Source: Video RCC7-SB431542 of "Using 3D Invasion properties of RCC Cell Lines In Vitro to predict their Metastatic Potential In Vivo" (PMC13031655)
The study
The authors grow human RCC cell lines as 3D spheroids, embed them in a hydrogel of rat collagen I (3 mg/ml) and fibronectin (10 µg/ml), film them, and compare their behaviour with that of the same lines in animal models.

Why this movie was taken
It belongs to a test of the TGFβ pathway. RCC7 cells, a patient-derived line with functional VHL, were coated with magnetic nanoparticles, assembled into a spheroid and embedded in the gel with SB-431542, a TGFβ receptor inhibitor; the dose is not given in the main text. Separate movies show the RCC7 control and the 786-O line with and without inhibitor. Single panel, greyscale transmitted light, with no fluorescent marker described for this movie. The methods describe a CELLCYTE X imager, 4X, hourly imaging; the printed clock runs from 00:00 to 90:00 (apparently h:min) over 46 frames, so about 2 h per frame. Scale bar 100 µm.

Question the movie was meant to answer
How do the spheroid and its cells behave in the surrounding gel over time when TGFβ receptor signalling is inhibited?

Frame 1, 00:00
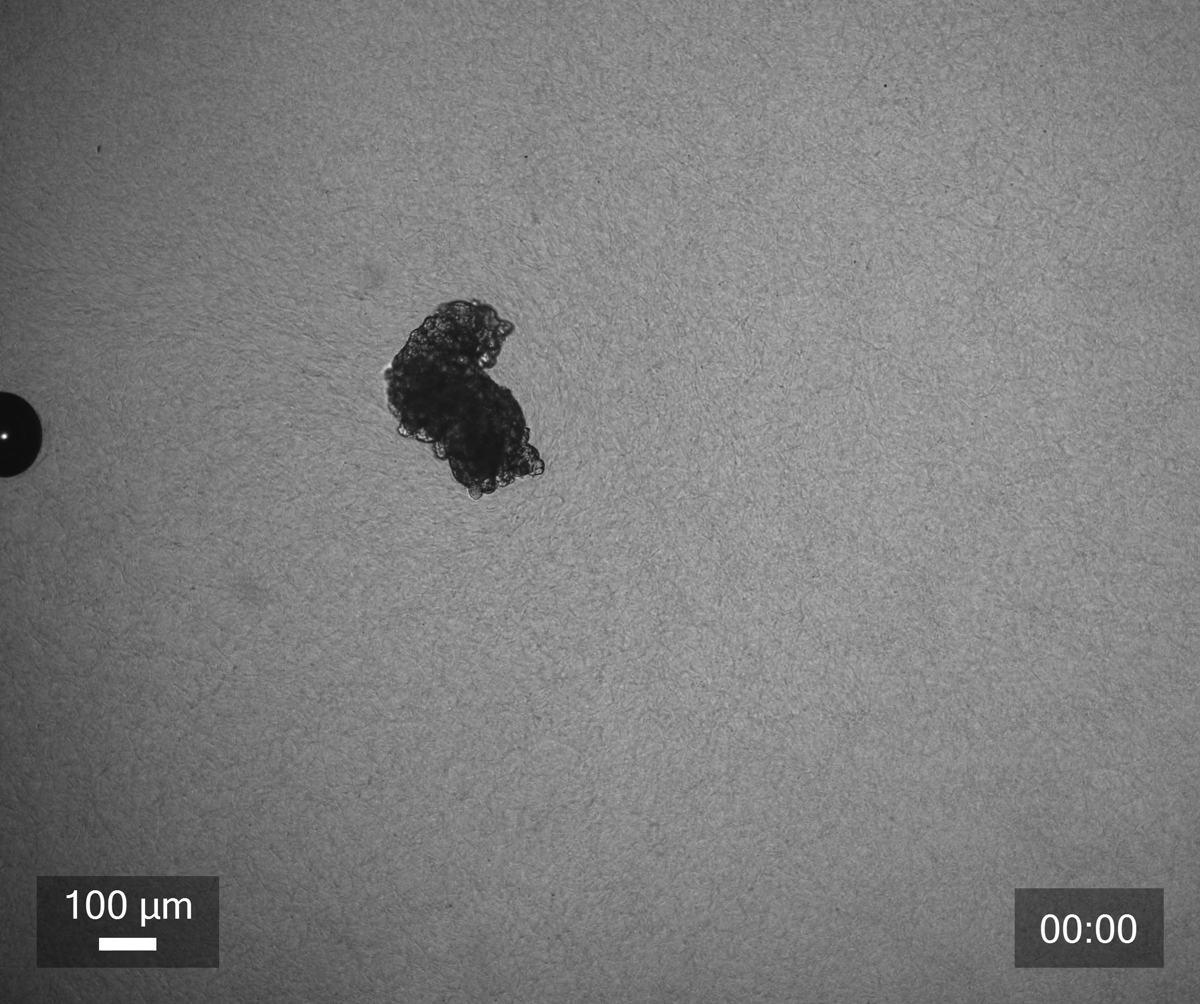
RCC7 renal carcinoma cells, held together by cell–cell adhesions, face a collagen I–fibronectin gel that they can grip through integrins, pull on with actomyosin and, if they invade, push through or digest. In other carcinomas, TGFβ binding its receptors activates SMAD2/3 and often promotes looser junctions, contractility and matrix remodelling. SB-431542 blocks the type I receptor kinase (ALK5, and also ALK4 and ALK7), so the movie asks what these cells still do without that input: stay together, spread, invade as strands or singly, or move as a group. Functional VHL should let them degrade HIF-α when oxygen is available.

At the start the cells form a compact, bent aggregate about 340 µm long that has not rounded up into a sphere, so its cohesion has probably not yet smoothed out the shape left by magnetic assembly. Cell layers and probably the nanoparticles make its core opaque. At the rim, rounded cells bulge outward individually, with no clear protrusions or detached cells in the gel, so invasion has not visibly begun. Collagen fibres already run in a loosely aligned stream toward one flank. That could reflect gel flow during casting or early cell traction; a single frame cannot separate them.

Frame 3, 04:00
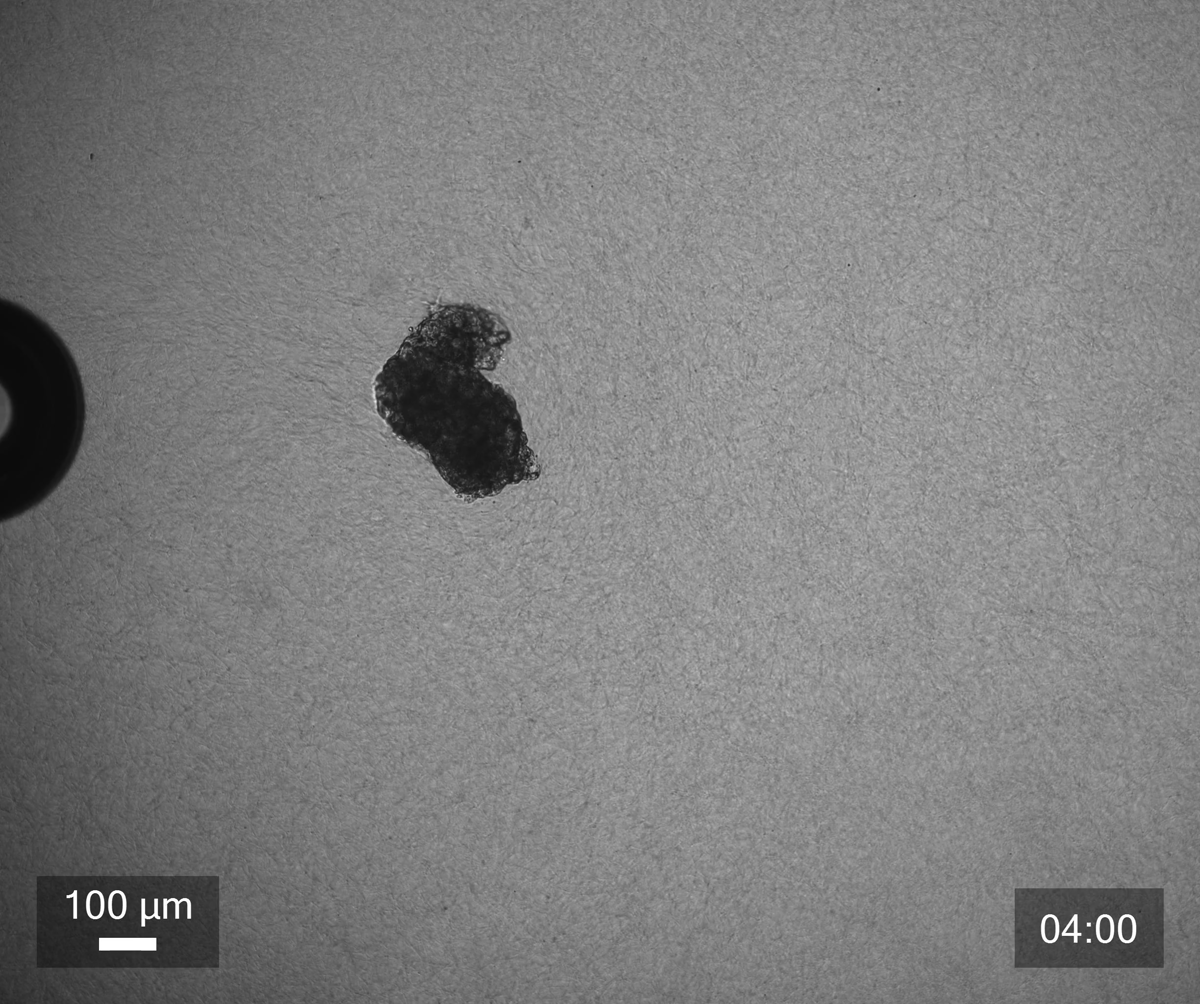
The RCC7 cells are probably tightening their contacts and beginning to engage the matrix. By 02:00 many rim cells no longer bulge as separate spheres, and by 04:00 the flank facing the aligned fibres has a smoother, more continuous edge with its small notches filled. Cadherin adhesion and cortical actomyosin could flatten cells against their neighbours this way, though integrin-driven spreading on collagen and fibronectin would also do it. The aggregate keeps its bend and roughly its length, so smoothing is local rather than full rounding.

At 04:00 a few fine, spiky projections appear on the outer edge of the upper lobe, probably the first exploratory protrusions. No cell has clearly detached. These early steps proceed with the inhibitor present, although its effect on their rate cannot be judged without the control.

The aggregate's small displacement is mostly shared by distant gel specks, so it is not migration; the enlarging gas bubble may also strain the gel, making fibre alignment weak evidence of cell traction.

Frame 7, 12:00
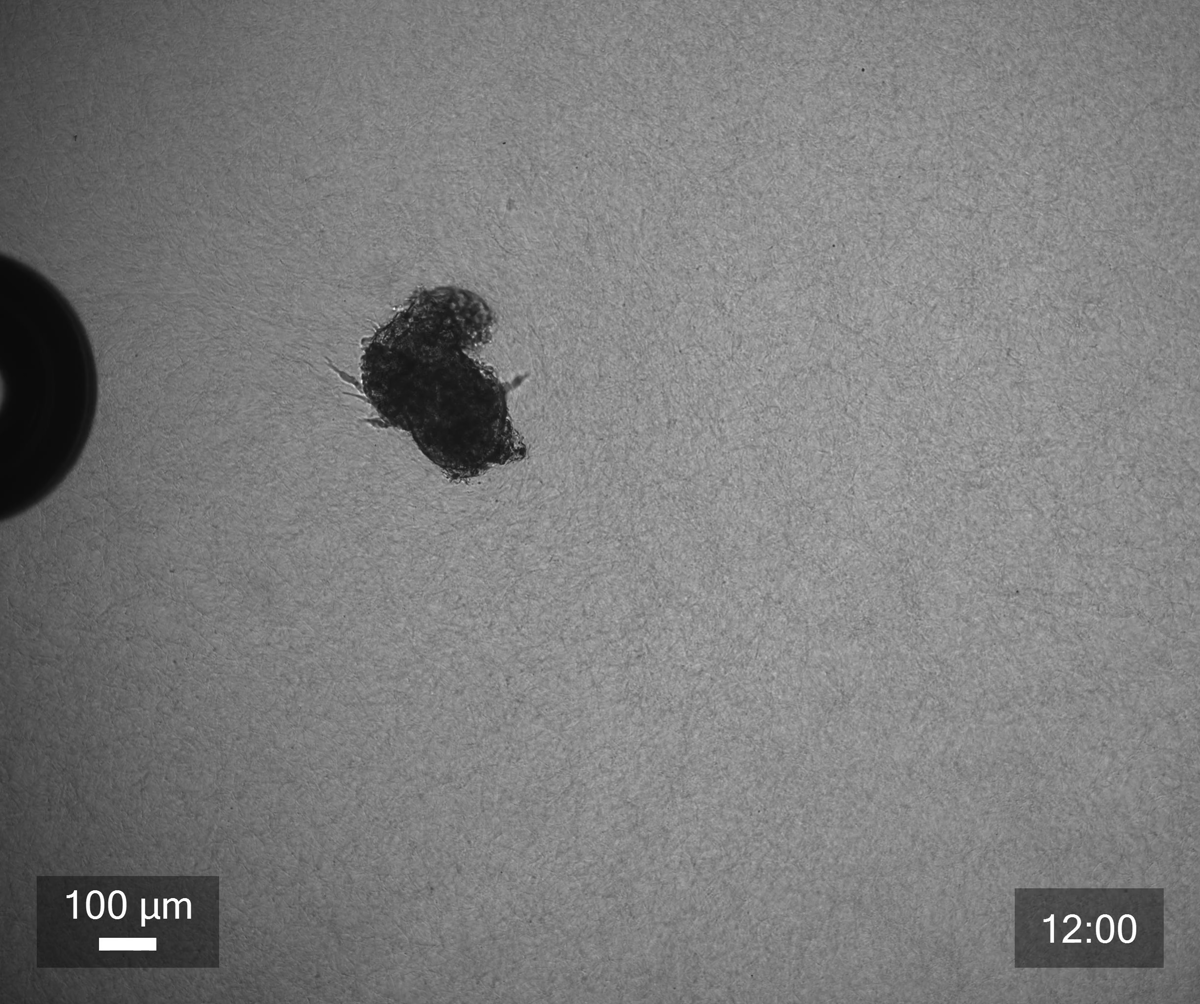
RCC7 cells have now begun to invade the collagen while still attached to the aggregate, so ALK5 inhibition, if effective here, does not block this first step. On the flank facing the aligned fibres, small spikes seen at 06:00 lengthen over the next hours. By 12:00 one is a tapered, spindle-like extension reaching roughly 70–80 µm into the gel, with a shorter one beside it. Another appears late on the opposite flank. Their thickened bases suggest that cell bodies are following the processes out, as in integrin-dependent, actin-driven mesenchymal invasion; whether proteases clear the path cannot be seen.

The longest extension roughly follows the fibres, consistent with contact guidance, but the opposite one suggests that this prealigned stream is not essential. Protrusion is also reversible: a fine process on the upper lobe lengthens by 08:00, then has largely gone by 12:00, probably retracted. The aggregate keeps its bend, about 50 µm deep at both 06:00 and 12:00, so cohesion holds the cells together without further rounding; the upper lobe's smoother look is partly defocus. No cell has clearly detached, and the aggregate still moves essentially with the gel.

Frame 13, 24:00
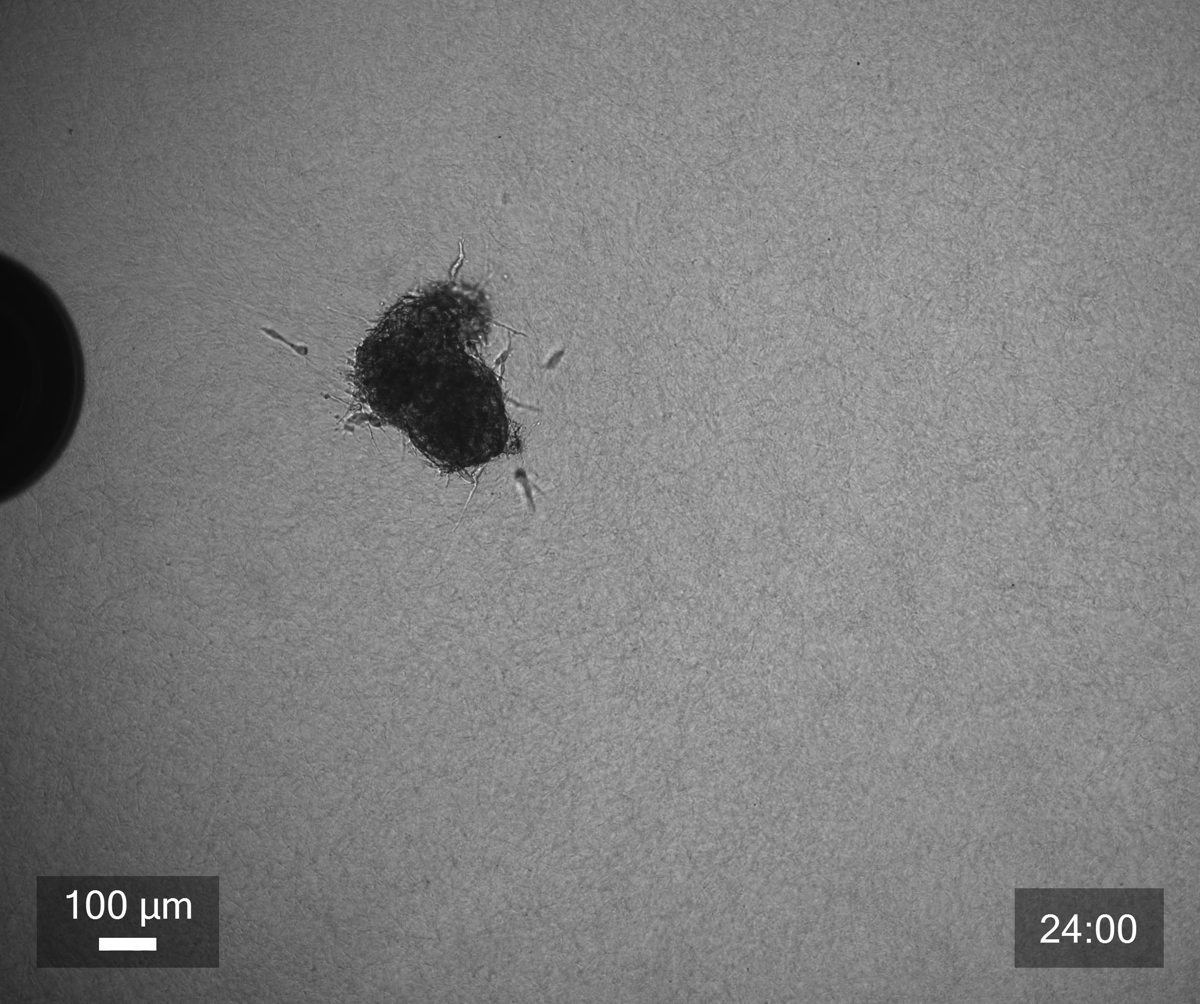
RCC7 cells now leave the aggregate as single invaders, so an effective ALK5 block would not prevent detachment or migration. By 14:00 the cell behind the opposite-flank protrusion has probably separated and rounded up. It stays compact for hours, too long for an ordinary mitosis, then sends out small processes and elongates by 24:00. The leading cell on the fibre-facing flank separates by 20:00 as a spindle with a long front and rounded rear, and moves along the aligned collagen at roughly 10 µm/h, leaving a gap of about 85 µm. This polarity suggests adhesion at the front and actomyosin-driven rear retraction. A third cell appears free at the lower tip by 24:00.

More cells extend processes around the rim, including the upper lobe and concavity, so invasion is not confined to the fibre stream. Meanwhile the bend becomes only slightly shallower and the aggregate does not contract in outline, so most cells simply keep their contacts while a few lose theirs. The control is needed to show whether inhibition changes how many leave.

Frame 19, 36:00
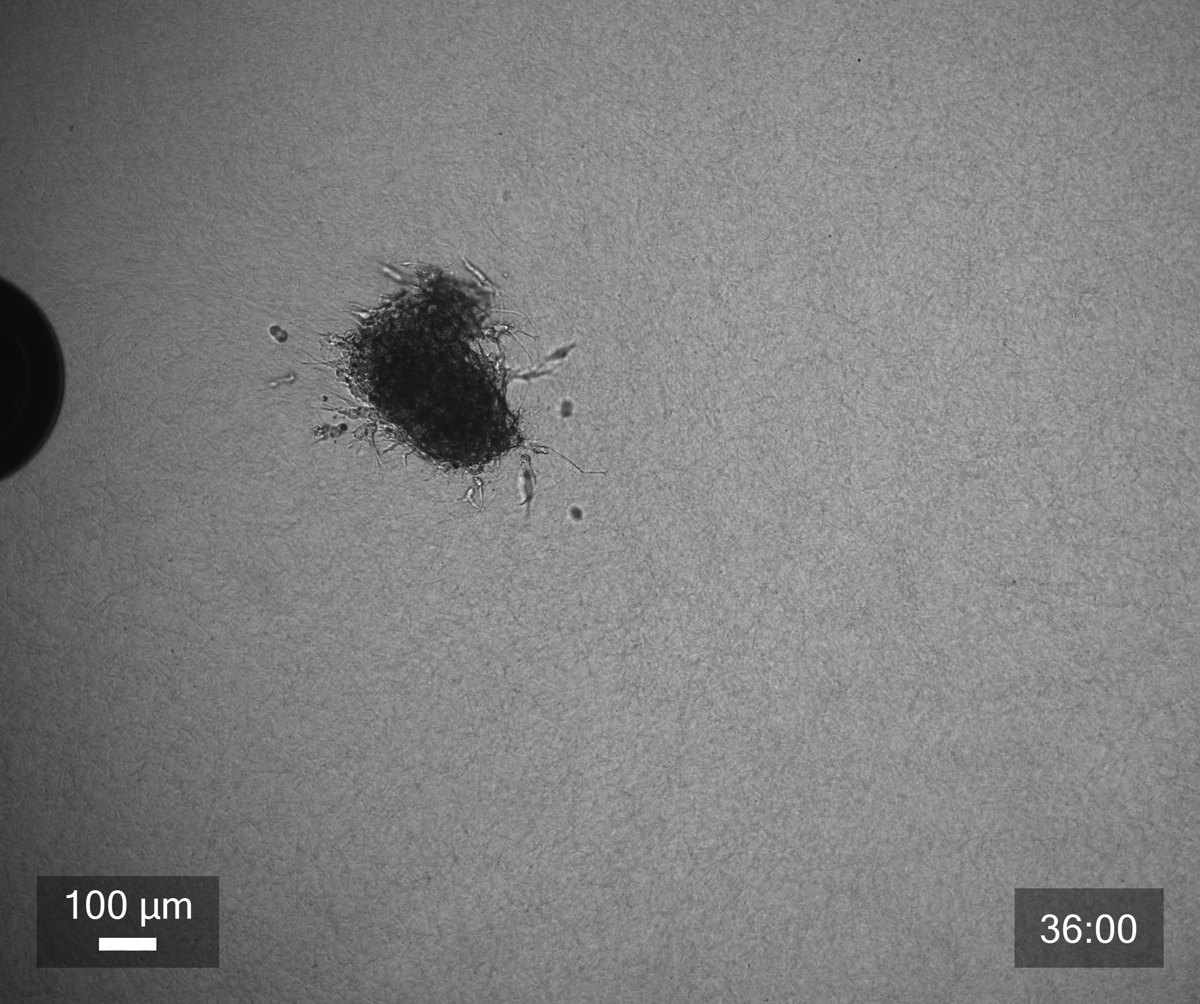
RCC7 cells keep leaving the aggregate, but those already free move unevenly: some stop and round up while others travel on. The leading cell on the fibre-facing flank shortens by 28:00, rounds by 30:00 and stays compact to 36:00 with no net advance, so its earlier speed was not sustained. Losing front adhesion while cortical actomyosin contracts would explain this. Six hours is long for mitosis alone, though its two-lobed look at 36:00 leaves late division possible; stress or early death is another option.

A cell below the leader detaches around 30:00–32:00 and shortens, yet still moves outward about 50 µm by 36:00, near 12 µm/h, so a short body does not mean a stalled cell. Near the lower tip, two spindles diverge by 28:00, and one moves off and rounds. On the opposite flank, a long spindle is lost and a rounded cell appears nearby by 36:00, probably the same cell.

More rim cells extend processes and the upper lobe looks looser. The concavity partly fills while the whole mass grows slightly in outline, which points to outgrowth or rearrangement rather than compaction. Under inhibitor, release continues but dispersal stays short-range.

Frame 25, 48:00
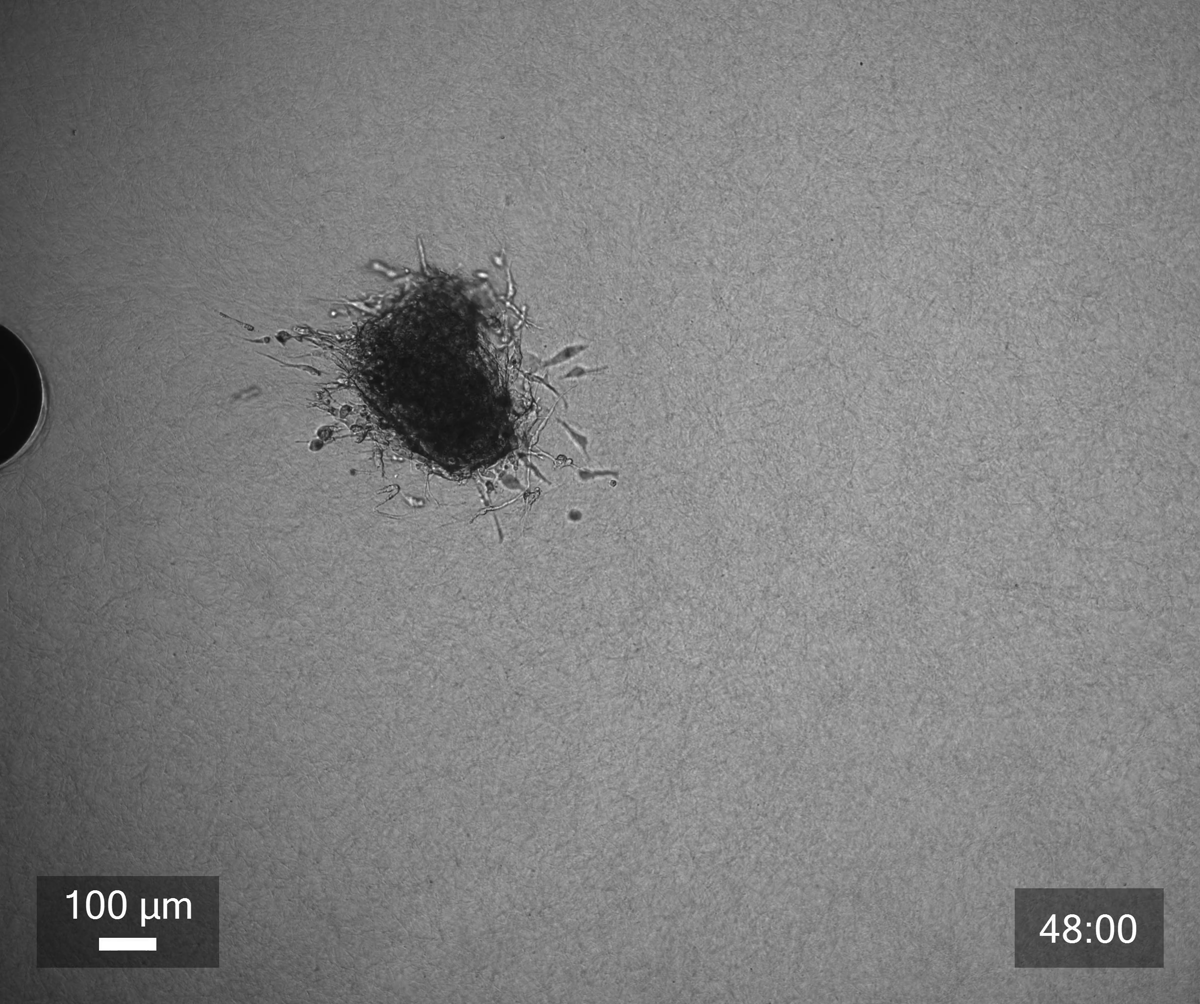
Free RCC7 cells that had rounded are resuming invasion, so rounding was a reversible pause for at least some of them. The leader on the fibre-facing flank regains processes by 42:00 and sends a long, thin extension along the collagen by 46:00, arguing against the early death I raised. By 48:00 a slender element lies ahead of its compact body: a separated daughter, a second cell or part of its own process. The body itself has barely advanced. The neighbour below keeps moving outward, about 70 µm in 12 h, most of it by 40:00. On the opposite flank, rounded cells elongate again by 46:00–48:00. One compact cell beyond the lower tip stays round throughout, perhaps quiescent or dying.

Around the rim, more cells form processes or spindles, while the aggregate's bend shrinks to about 27 µm deep. The mass as a whole enlarges as this happens, so cells are filling the bend by outgrowth or rearrangement, not by packing tighter. Renewed protrusion fits rebuilt integrin adhesions and actin polymerisation, showing that release and motility persist under the inhibitor; any partial slowing needs the control.

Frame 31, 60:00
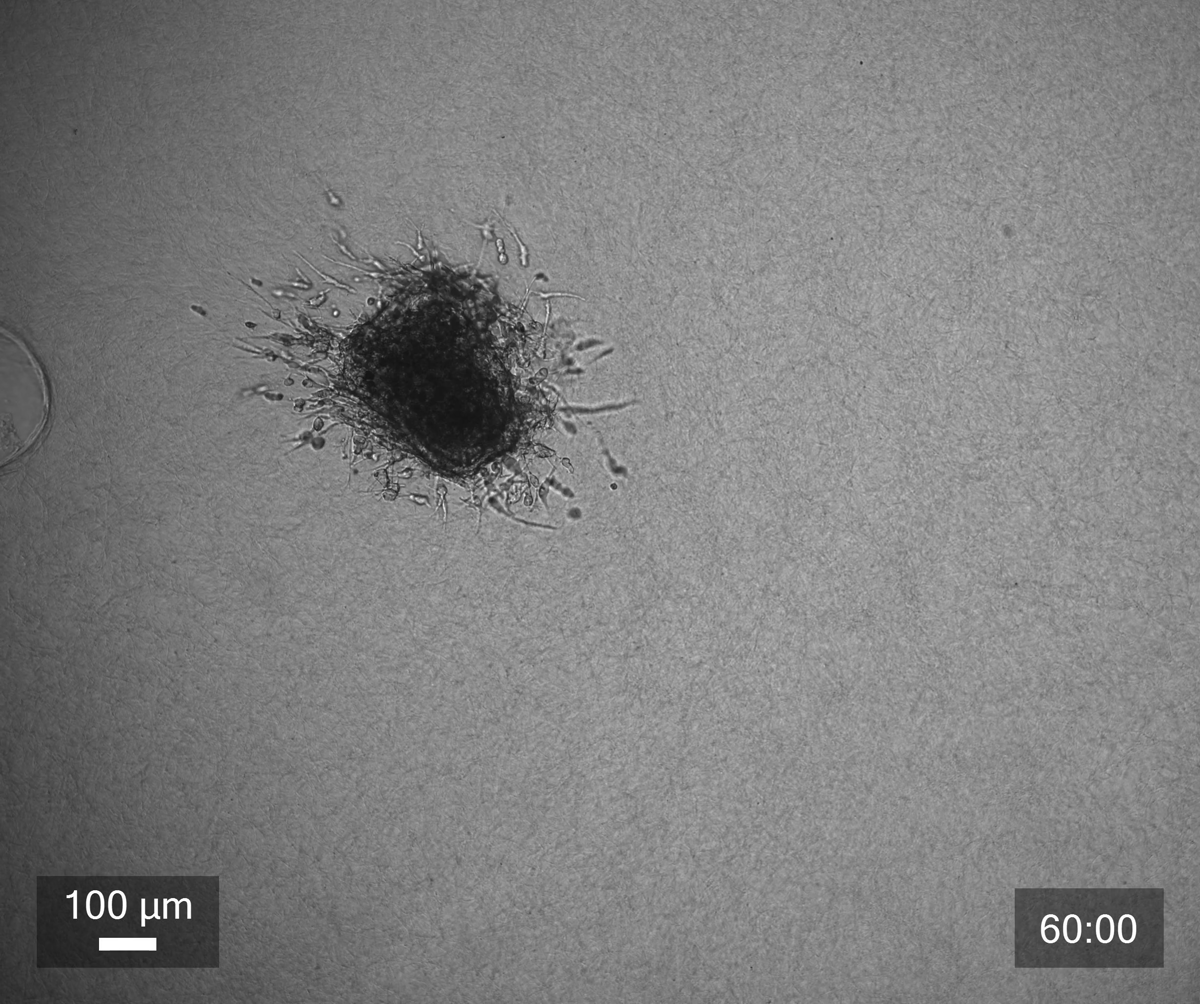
RCC7 invasion is becoming a broader stream of release, with cells leaving nearly the whole rim. The slender element ahead of the leader was an independent cell or daughter: it extends a long front process along the collagen until 54:00, then shortens as its body advances about 90–100 µm over the interval, roughly 8 µm/h. A compact cell follows about 100 µm behind. Gel specks barely shift while the nearby bubble loses its gas, so this is true migration.

From the upper lobe, an outgrowing file elongates between 52:00 and 58:00 and probably releases the cell that is free by 60:00. On the opposite flank, one cell sends out a long process at 52:00–56:00, then contracts, while another long process extends by 60:00. This fits protrusion, adhesion and actomyosin pulling in cycles, independent of continued ALK5 signalling if the block holds.

Not all cells advance: the formerly moving lower neighbour stalls, and the round cell beyond the tip remains inert. The dense core persists while the cohesive mass around it begins to widen clearly, from about 306 to 332 µm in equivalent diameter, so spreading or division at its edge more than offsets the cells that leave.

